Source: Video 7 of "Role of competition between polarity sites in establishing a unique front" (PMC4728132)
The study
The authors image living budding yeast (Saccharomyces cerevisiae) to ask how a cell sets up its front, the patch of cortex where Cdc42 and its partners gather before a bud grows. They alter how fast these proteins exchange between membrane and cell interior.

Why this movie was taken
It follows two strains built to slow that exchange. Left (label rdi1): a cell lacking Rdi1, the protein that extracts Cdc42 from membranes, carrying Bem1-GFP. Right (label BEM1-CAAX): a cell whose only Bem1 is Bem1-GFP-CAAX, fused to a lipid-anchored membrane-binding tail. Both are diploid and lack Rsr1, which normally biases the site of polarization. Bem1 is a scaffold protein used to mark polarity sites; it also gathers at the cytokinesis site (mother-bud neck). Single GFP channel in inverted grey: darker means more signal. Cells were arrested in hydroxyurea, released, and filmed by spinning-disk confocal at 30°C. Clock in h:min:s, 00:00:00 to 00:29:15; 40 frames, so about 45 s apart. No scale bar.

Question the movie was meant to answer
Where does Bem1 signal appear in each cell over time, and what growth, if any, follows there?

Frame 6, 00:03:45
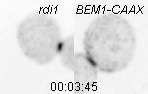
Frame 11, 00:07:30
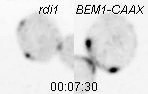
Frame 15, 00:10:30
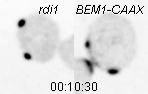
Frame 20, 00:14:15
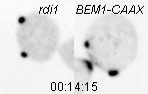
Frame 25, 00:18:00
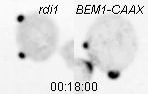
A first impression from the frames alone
Granular Bem1 on one flank becomes one cluster within minutes, yet the two flanks then coexist for over 20 minutes. Seen: on the flank that labels first, Bem1 is a string of uneven patches at 2:15-5:15 and at least two blobs at 6:00. By 7:30 it is one dense cluster. The other flank goes from a smooth stripe to a compact patch over the same time. After that, neither of the two separated clusters is removed. Known: competition is thought to run through exchange with the cytoplasm. Inference: with Bem1 tethered, nearby patches may merge by diffusion or local capture in the membrane, while distant clusters are poorly coupled. Competition would then depend on distance, not simply be slow everywhere. The background does not explain this difference in scale. One cell, 45 s sampling and the lack of a close-up at 6:45 limit the claim.

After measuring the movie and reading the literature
Patchy stripe focuses; two bud sites persist
In one yeast cell whose polarity scaffold is anchored to the membrane, a patchy stripe of signal focuses into one spot within about two minutes while a second spot across the old neck survives to the end, but the movie cannot show whether patches merge or whether competition depends on distance.

The tests the idea needs cannot be run here: tracing Bem1 movement within the membrane, and plotting lifetime against distance in many BEM1-CAAX cells. The one cell in which I could compare several distances, an rdi1 cell in Video 6, goes against it.

What is seen, in one BEM1-CAAX cell: the upper flank labels first. Its grains at 2:15-3:45 do not persist between frames, and the stacks were deconvolved, so I do not count them. At 5:15 and 6:00 two bumps about 1 um apart recur in position, though the second dip is marginal. The missing 6:45 frame has one peak between them. Both flanks narrow in that same step, and both sites then last 22.5 min.

What this supports: focusing does not need tethered Bem1. Across the main movie and Videos 1 and 6, 7 of 9 sites narrow clearly, in 4 of 4 cells; among cells with untethered Bem1 it is 5 of 7 sites in 3 of 3 cells. Two sites do not. Broad Bem1 caps that narrow and brighten over minutes were reported by Klunder and colleagues.

What remains open: merging or rebuilding. For rebuilding, neither blob dims while the gap between them fills, signal rises, and the average Bem1-CAAX recovery half time, about 22 s, is shorter than a frame. For merging, the peak lands between the blobs, signal in the narrowing step rises only 1.4-fold, and diffusion could cover about 0.7 um per frame. I favour recruitment, but this is inference.

The far sites are not clearly independent. After 8:15 the upper loses about half its signal, with fluctuations, while the lower grows. Slow competition left incomplete at budding fits, but cause is untested; clipping and self-limiting feedback remain possible.

On distance, in Video 6 foci about 1.7 um apart coexist 6.75 min, and a site at intermediate distance from the winner is lost before the nearest and the farthest. The source shows close BEM1-CAAX clusters coexisting and says such coexistence suggests merging is inefficient. Chiou 2021 reports outcomes uncorrelated with distance in another mutant. None of these tests sub-micron patches in BEM1-CAAX cells.

The source prints this cell in Fig 7C. I read the finding as ordinary narrowing plus the paper's own slow competition; only sub-micron fusion is left, untested.

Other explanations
1. Lateral merging of sub-patches contributes (about 30%; can coexist with recruitment).
For: two bumps at f8-f9, one peak between them at f10; diffusion range as above.
Against: neither blob position dims; signal rises; the paper judges merging inefficient in its slow-exchange strains.

2. Competition depends on distance, near fast and far uncoupled (about 8%).
For: two scales in this one cell.
Against: 1 of 1 cell with several distances does not fit. In Video 6 (rdi1, so tethered Cdc42 turnover but not tethered Bem1; projected distances, equal scale assumed) foci about 12 px apart (1.7 um) at f12 coexist f11-f20, 6.75 min. A focus about 17 px from the winner is lost by f15; one about 25 px away is lost at f21. Fig 6C: close BEM1-CAAX clusters coexist for minutes. Fig 7B cell 2: close sites both bud. Chiou 2021 finds no correlation with distance, in a normal-Bem1 strain.

3. Noise sharpened by processing makes the grains (about 60% for f4-f6; about 20% for f7-f9).
For: time-lapse stacks were deconvolved; no persistence at f4-f6; f9 dip marginal.
Against: positions recur at f8 and f9.

4. Projection and neck glow (contributes, about 30%): a curved area is flattened into a line and the neck end overlaps cytokinesis signal.

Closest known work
Nearest: PMC3861033, Klunder 2013 (opened by passages). Same: Bem1-GFP caps begin broad and faint, then narrow and brighten over minutes. Differs: latrunculin-treated cells, mostly one site, Bem1 not tethered. Its model also has noise merging into a broad cap, as summarised in a check.

PMC4728132, source (opened). Same: this cell's coexistence, slow competition, merging judged inefficient. Differs: no granularity or distance measurement found.

PMC8116050, Chiou 2021 (opened by passages). Same: outcome not correlated with distance between two initial sites; competition aborted at budding. Differs: large cdc12-6 rsr1 CDC24-38A cells, not BEM1-CAAX; formed sites, not sub-patches. I read the legend, not the plot.

PMC4383620, Bendezu 2015 (opened by passages). Same: membrane capture of mobile Cdc42, multiple sites. Differs: altered Cdc42, no distance test in the passages read.

Left as new: only the untested question whether sub-patches about 1 um apart fuse in the membrane when Bem1 is tethered.

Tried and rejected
A first radial profile used a control arc crossing text and other cells; replaced by clean right-hand cortex. Double maxima at f12 are clipping (18 pixels). The Video 1 profile pooled two streaks and showed no usable narrowing; I measured each site separately in two dimensions. My earlier wording that threefold growth rules out gathering was too strong, because the narrowing step itself is 1.4-fold. The rdi1 upper site, which I first cited as narrowing 10.8 to 6.0 px, is not clear in two dimensions and is now counted as a failure. Video 6 detections on row 69 and at (48,66) are clock text. The neck signal jump at f33 lies with the neighbouring daughter and was not pursued.

